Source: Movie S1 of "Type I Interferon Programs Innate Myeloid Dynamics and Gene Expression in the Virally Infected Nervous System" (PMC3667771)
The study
The authors inject lymphocytic choriomeningitis virus (LCMV), a virus that does not directly kill the cells it infects, into the brains of OT-I mice, which cannot mount a T cell response to it and carry it for life. They follow innate immune gene expression and cell behaviour in the brain over months.

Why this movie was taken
It compares myeloid cells in living, anaesthetised OT-I CX3CR1-GFP+/- mice, by two-photon microscopy through a thinned skull. Green: GFP in CX3CR1-expressing myeloid cells (brain-resident cells such as microglia, and circulating cells such as monocytes). Red: blood vessels, filled with intravenous quantum dots. Four panels: top left, Naive (the caption says mock-infected); top right, day 15 after infection; bottom left, day 60; bottom right, day 145 (day 140 in the text). Each is a projection of a 60 µm z-stack, one frame per min for 56 min; clock in h:min. Scale bar 100 µm.

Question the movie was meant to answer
Do the shape and movement of the green cells, in the tissue and at the blood vessels, differ between the four conditions, and if so how?

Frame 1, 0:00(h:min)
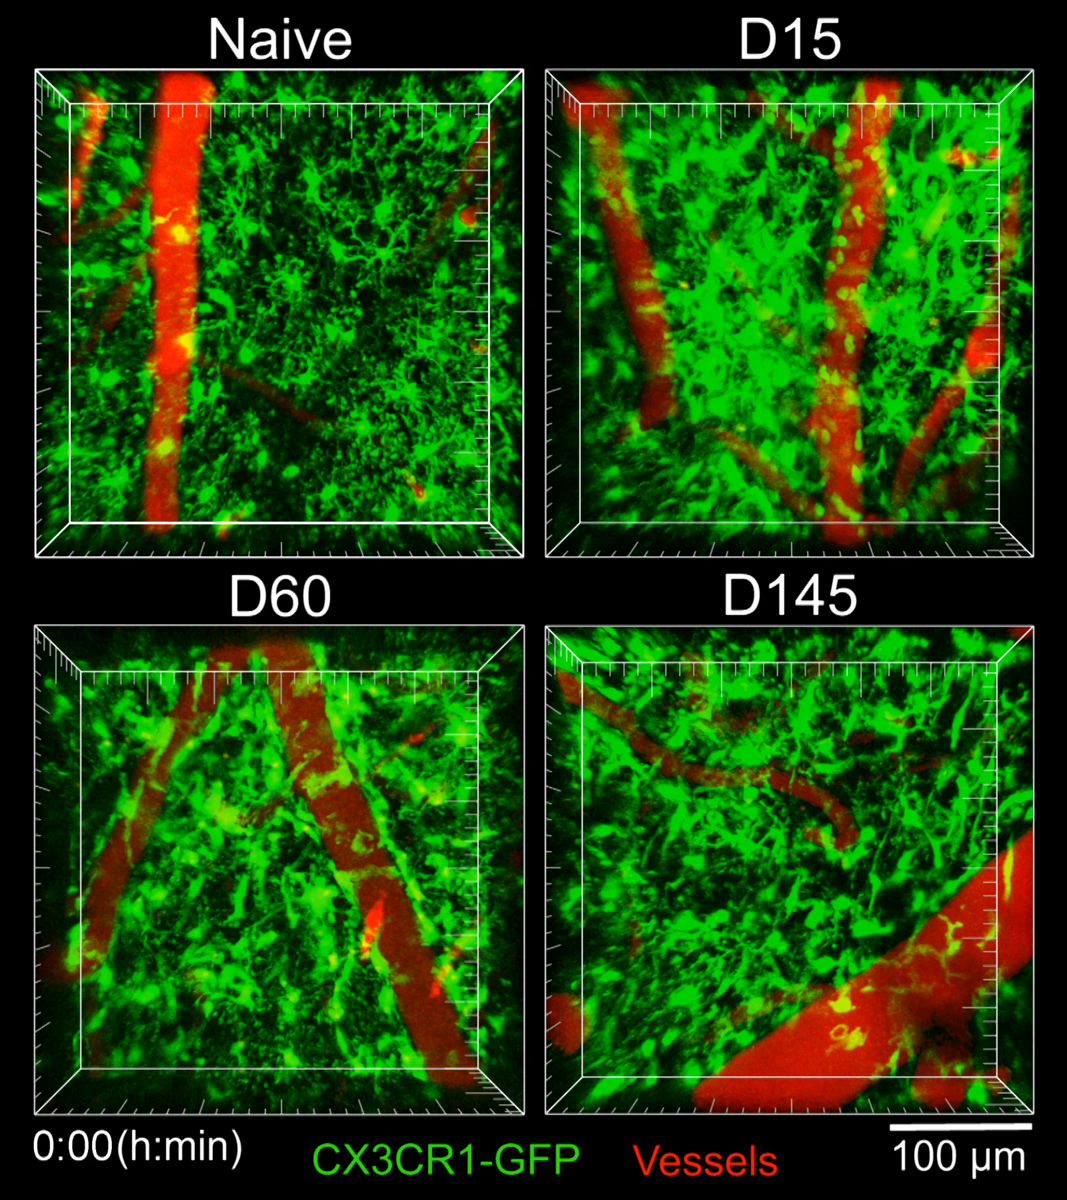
Microglia, the brain's resident macrophages, normally tile the tissue in separate territories, each sampling its surroundings with fine, restless processes around a fairly fixed soma. Vessels carry circulating monocytes, which patrol or adhere when endothelium is activated, while perivascular and meningeal macrophages sit outside the lumen. CX3CR1-GFP marks all of these, so shape, position and movement must separate them. Because LCMV does not kill its host cells and OT-I mice mount no T cell response to it, the experiment asks what innate sensing of a persistent virus alone does to these cells.

In the mock-infected brain, microglia look at rest: small somata, thin branched arbors, regular spacing, and few GFP+ cells at the large vessel. By day 15 they are swollen and crowded, with thick processes that blur territories, and many compact, rounded cells stud the vessels, probably monocytes adhering to activated endothelium. At day 60 the parenchymal cells remain coarse, but the vessel-associated cells are mostly elongated or flattened along the walls. At day 145 microglia are still thickened, some rod-like, and branched cells lie over the large vessel, resembling perivascular or meningeal macrophages. Activation therefore appears to outlast the rounded vascular population. A projected still cannot show whether cells are inside the lumen, or which ones move.

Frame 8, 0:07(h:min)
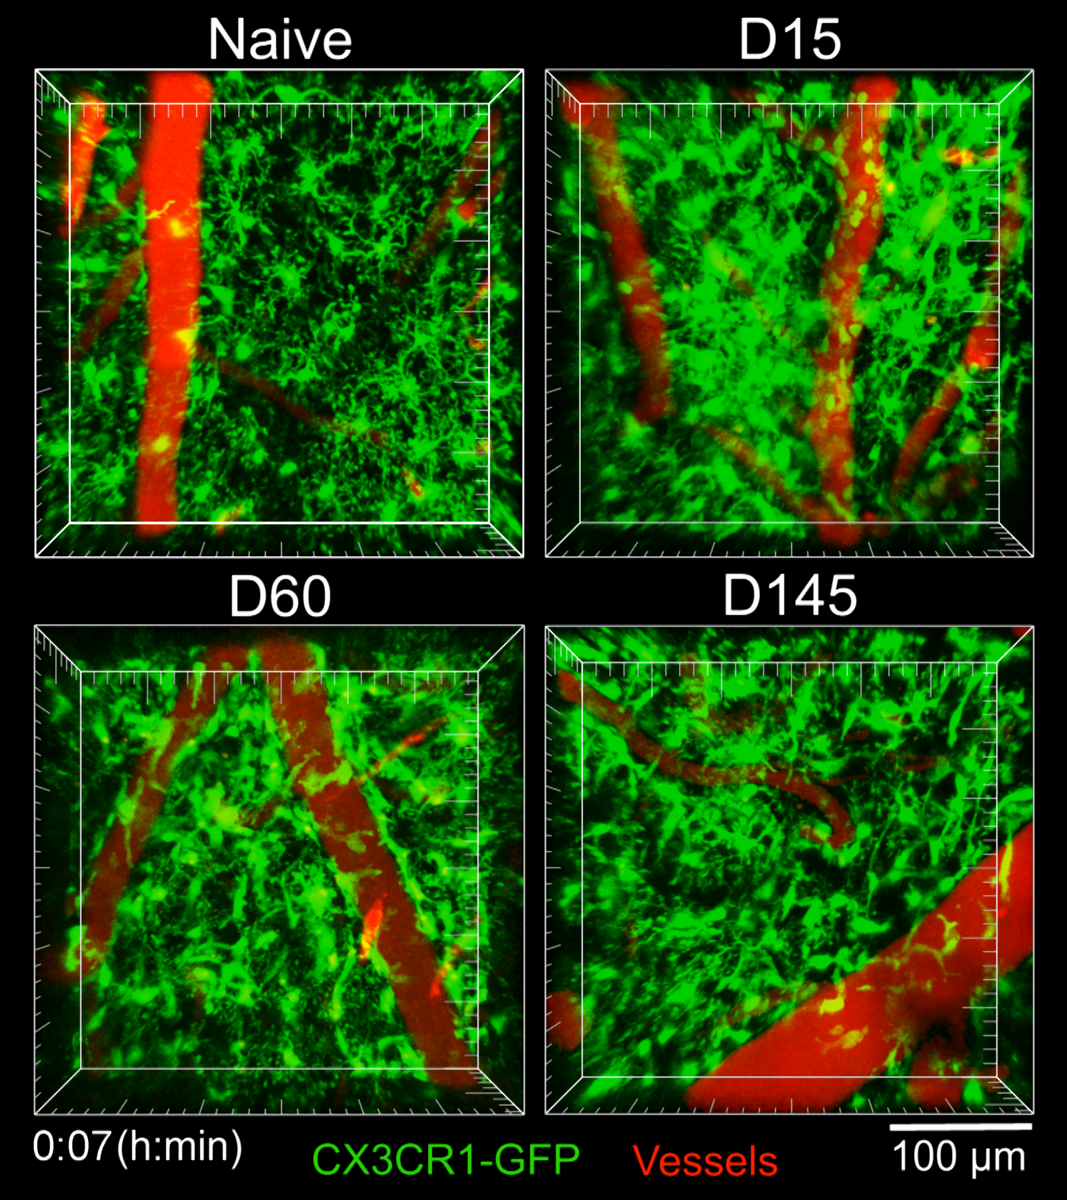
The rounded CX3CR1-GFP+ cells at the day 15 vessels are a crawling population. Many on the large vessel can be followed from one minute to the next, and 13 of 15 steady paths run the same way along it, toward its junction with a smaller branch, at a median net pace of about 3.5 µm/min. Freely flowing cells would pass far too fast to be caught as round bodies in successive one-minute stacks, so these are probably monocytes held on activated endothelium by integrins and pulling themselves along it. A single rounded cell also comes into view on the neighbouring vessel at about 0:04 and starts to creep. No cell is clearly seen entering the tissue.

The few vessel-associated cells in the mock-infected brain stay put. At days 60 and 145, the elongated or branched vessel cells change outline but largely keep their positions, more like macrophages probing from a fixed site, though slight focal drift could account for some of this. Microglia in all four brains keep their somata in place, so the clearest early difference in movement is vascular.

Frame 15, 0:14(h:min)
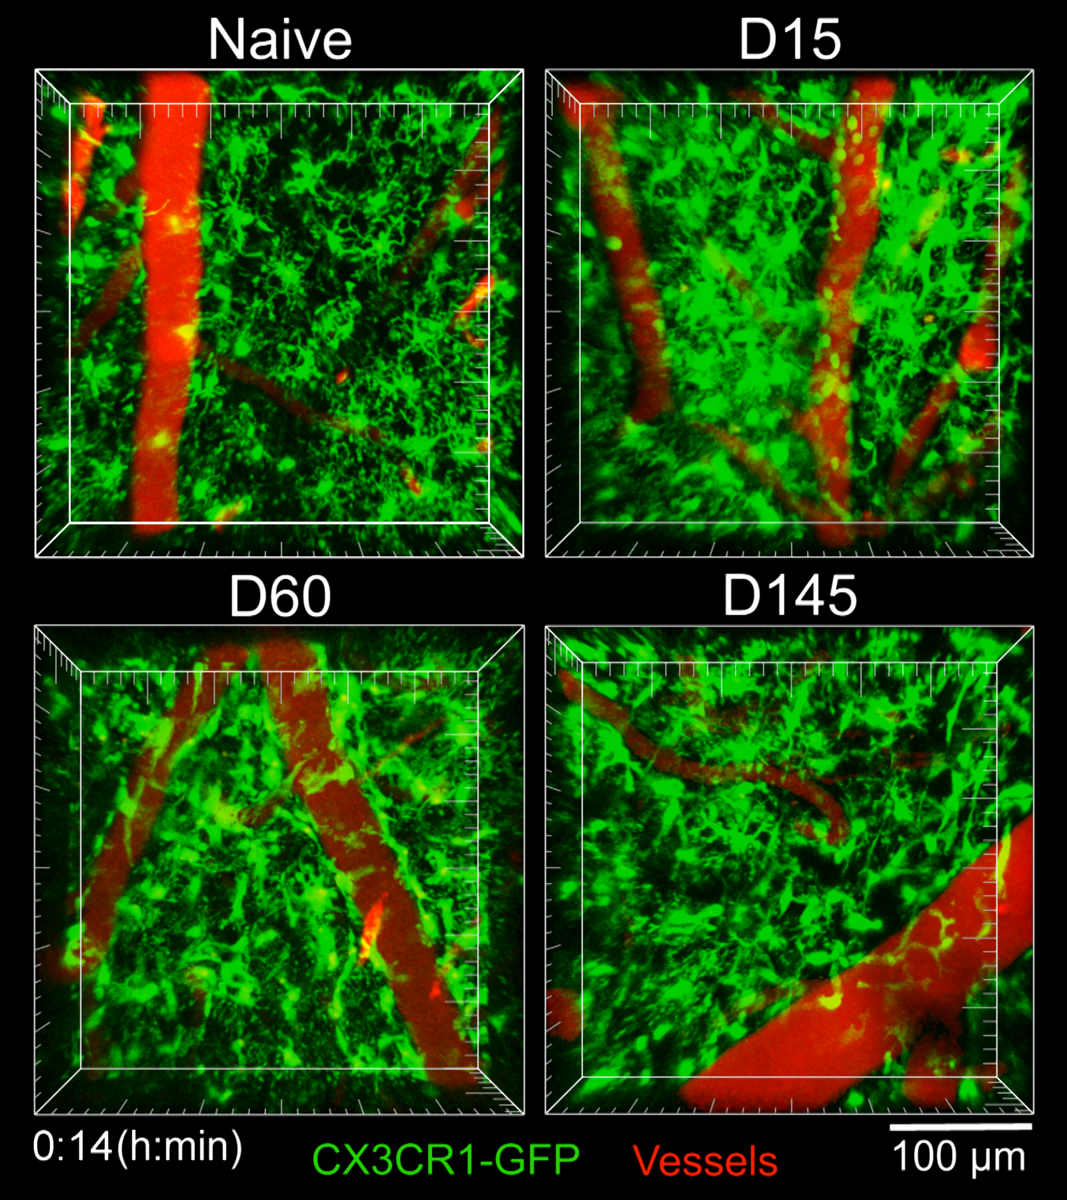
Crawling is the rule for the rounded CX3CR1-GFP+ cells at day 15. The isolated cell on the less crowded vessel creeps steadily about 30 µm in seven minutes, or 4 to 5 µm/min. Its neighbours on the large vessel, despite the crowding, keep a similar median pace of about 4 µm/min, nearly all still heading toward the junction end. That suits leukocytes pulling themselves over endothelium through integrins; patrolling monocytes in other microvessels crawl at roughly 12 µm/min, and they can travel with or against the flow [PMC5742122], while selectin-mediated rolling is far faster. So these are probably firmly adherent monocytes moving more slowly than typical patrollers, though the projection cannot prove which side of the wall they are on. Rolling or detaching cells could be missed at one stack per minute. The shared heading could follow blood flow or oppose it, because flow direction is not reported here.

Again, none clearly enters the tissue. The day 60 and day 145 vessel cells extend and retract parts of their outline from largely fixed sites. The mock-infected vessel cells barely change, and parenchymal somata stay in place in every brain.

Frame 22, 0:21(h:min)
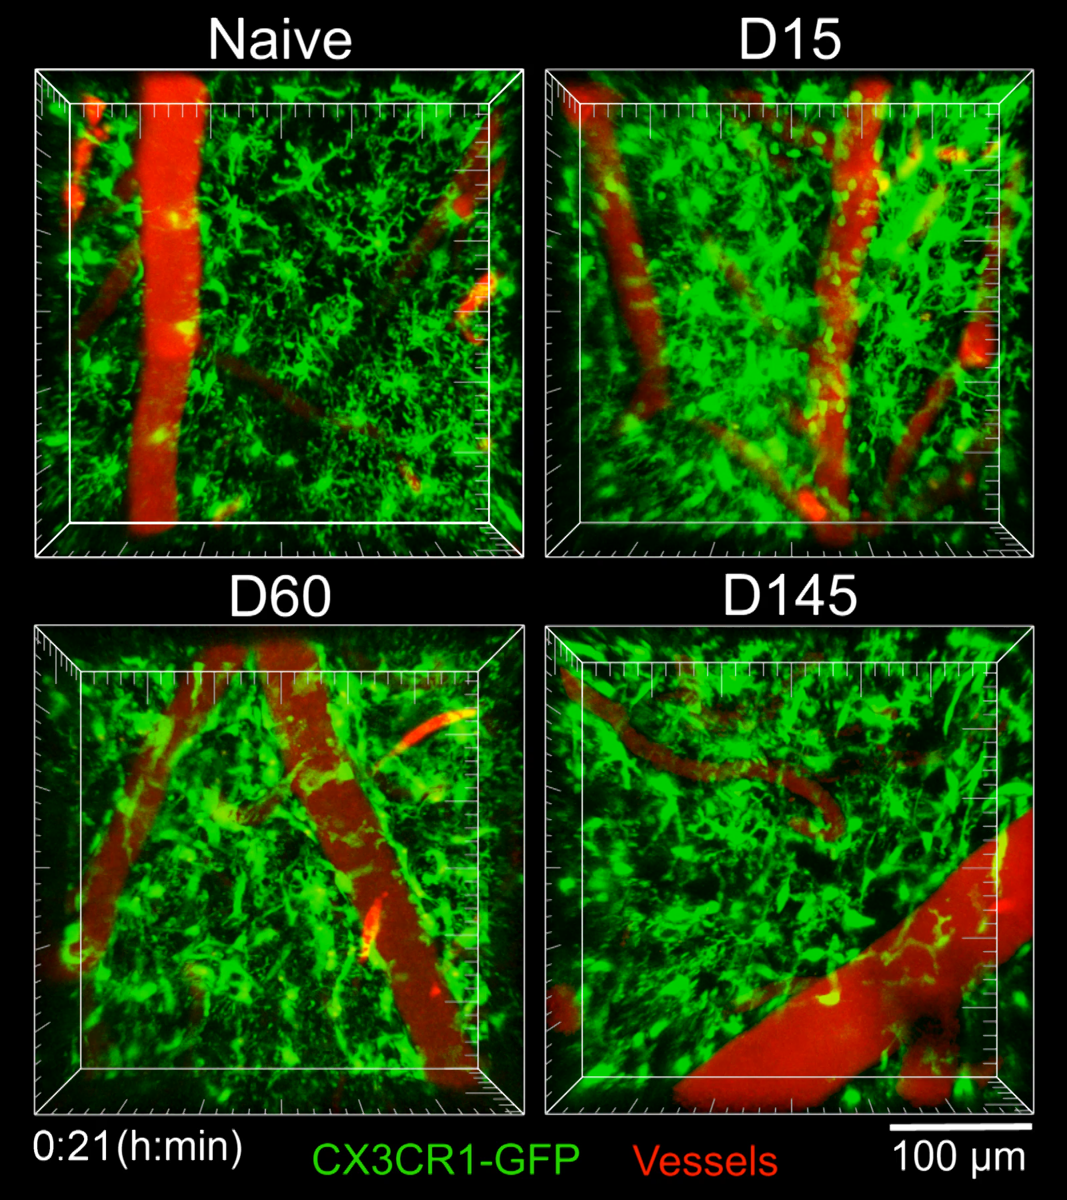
The day 15 neighbouring vessel now shows crawling in both directions at once. The isolated cell keeps creeping the same way for the whole interval, about 45 µm at 5 to 8 µm/min. From about 0:15 a second rounded cell travels the opposite way along the same vessel, about 50 µm in six minutes, or 9 µm/min, dimming toward the end as it probably follows the wall out of focus. Passive drag by blood flow cannot move two cells in opposite directions along one segment, so at least one of them must be driving itself, as patrolling monocytes do.

On the large vessel, the rounded cells still crawl mostly toward the junction end, at about 5 µm/min, while crowding stays similar, so arrivals and departures are probably near balance rather than one wave passing. Rounded cells also line a branch joining it, so adhesion spans connected segments. That fits venules with activated endothelium, perhaps displaying ICAM-1, VCAM-1 and chemokines, none of which is labelled here. No cell is clearly seen crossing into tissue.

At day 145, the branched cell over the large vessel reshapes its arms from a fixed site, while day 60 wall cells and the mock-infected brain change little. Vessel segments that brighten abruptly probably reflect focal shifts, not altered perfusion.

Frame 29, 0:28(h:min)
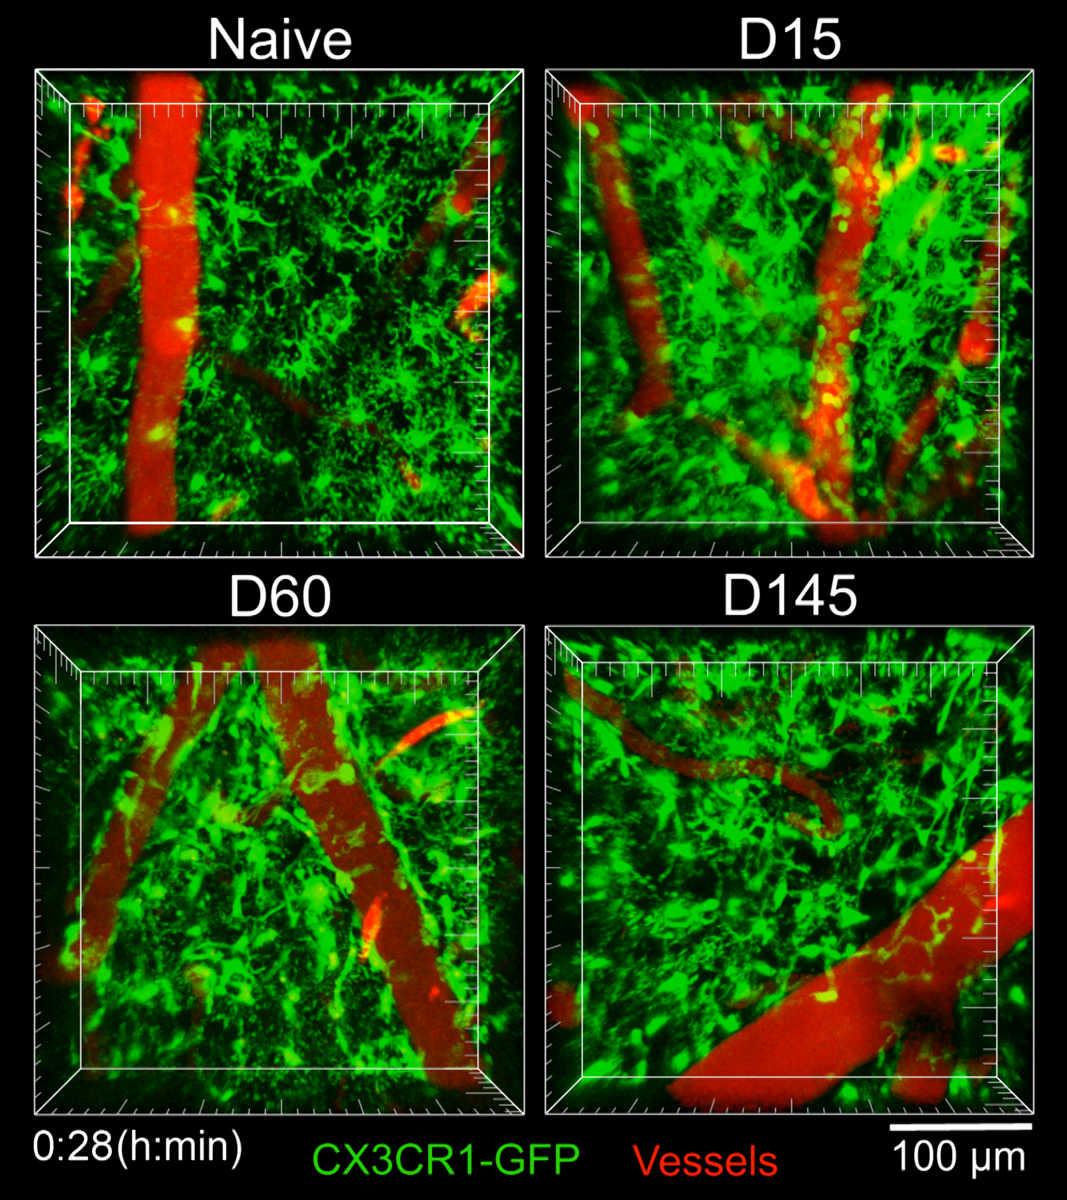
The day 15 vessels carry at least two kinds of CX3CR1-GFP+ cell, told apart by behaviour even on one vessel. On the neighbouring vessel, two flattened bands lying crosswise hold their place throughout, while the isolated rounded cell crawls another 45 µm or so, at about 6 µm/min, and nears the vessel's end. Nearby microglial somata also hold still, so tissue motion cannot explain the traffic. The bands are probably perivascular macrophages or other anchored wall cells, and the mobile cells probably adherent monocytes. On the large vessel, rounded cells keep crawling at about 4 µm/min, 13 of 14 steady paths leading toward the junction end. They look denser near the junction, where converging crawling, slower flow or stronger endothelial activation could gather them, but the vessel signal also brightens there, so a focal shift may exaggerate this. I still see no clear entry into tissue.

At day 60, wall cells alter their edges, but the broad cell near a side branch keeps nearly the same extent. At day 145, a small cell on the large vessel, tethered to the vessel margin by a stalk, pushes out a fine tip and draws it back within about two minutes, while the branched cell remodels its arms in place. Near 0:27 a compact cell appears at the vessel margin beside an elongated wall cell, either arriving there or coming into focus. The mock-infected vessel cells stay put.

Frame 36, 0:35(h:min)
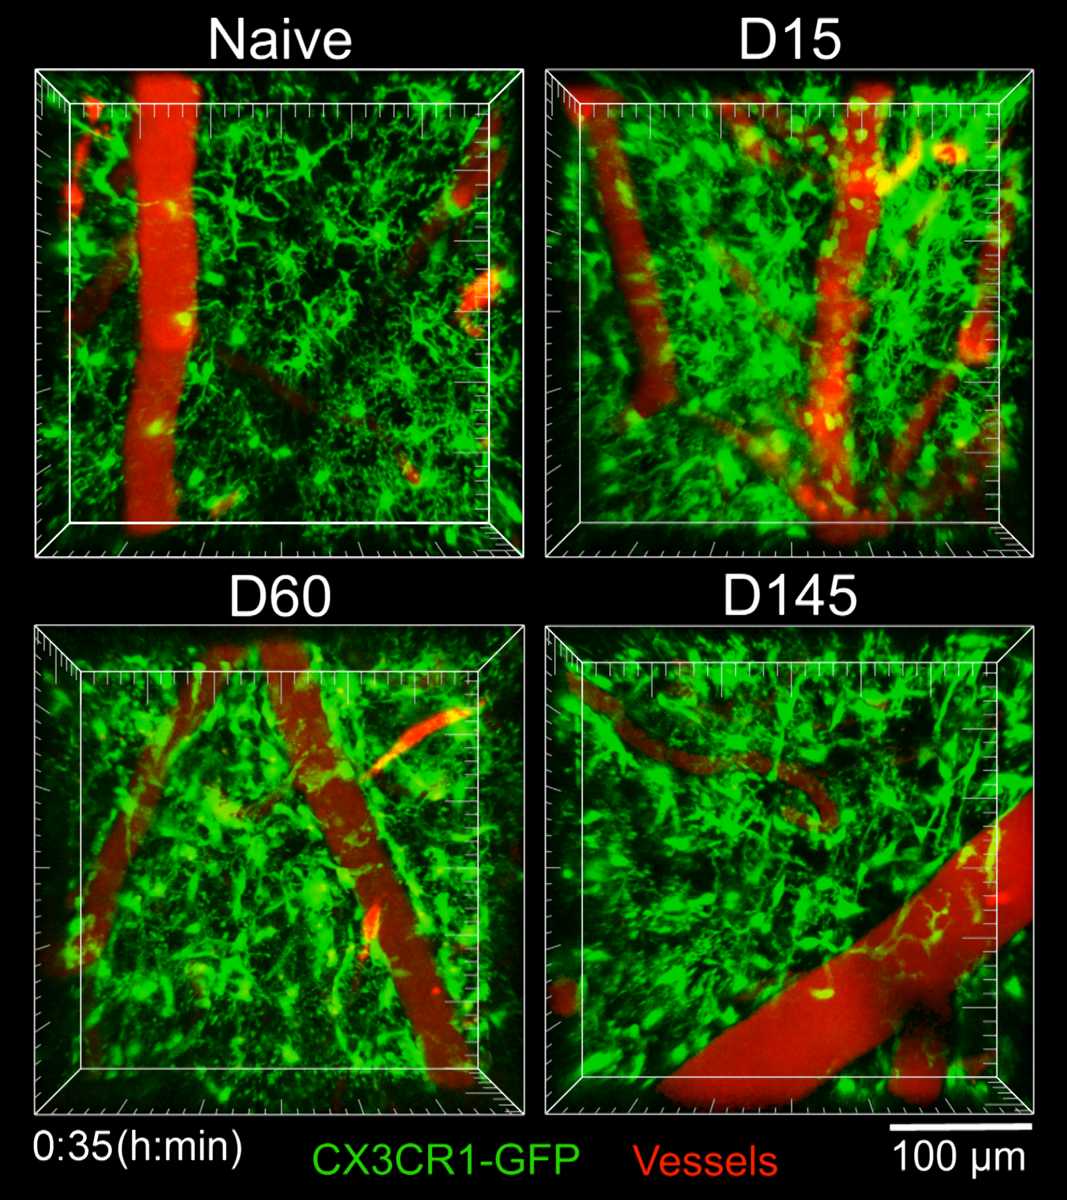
The day 15 endothelium is still holding a mobile population, probably adherent monocytes: rounded CX3CR1-GFP+ cells remain numerous along the large vessel, crawling at about 5 µm/min, with most paths toward the junction end and a few the other way. At the junction, a curved, elongated cell keeps its place while its rounded neighbours change, so it is probably another anchored wall cell. The vessel signal there has partly faded again, which favours focal drift as one cause of the earlier apparent build-up. On the neighbouring vessel, the long-tracked cell crawls out of view at the vessel's end by about 0:30, having covered about 140 µm in 25 minutes. No cell clearly enters the tissue.

At day 145, the small cell on the large vessel stays tethered at the same site, its stalk dimming, while the branched cell redraws its arms around a fixed position. The compact cell at the margin changes outline every minute, spreading into an irregular, elongated shape and rounding again without travelling far. Reshaping without sustained travel suggests local sampling by resident macrophages, though the margin cell's identity is open.

At day 60, wall cells keep their sites and a neighbouring vessel brightens abruptly, probably through a focal shift. The mock-infected brain is unchanged.

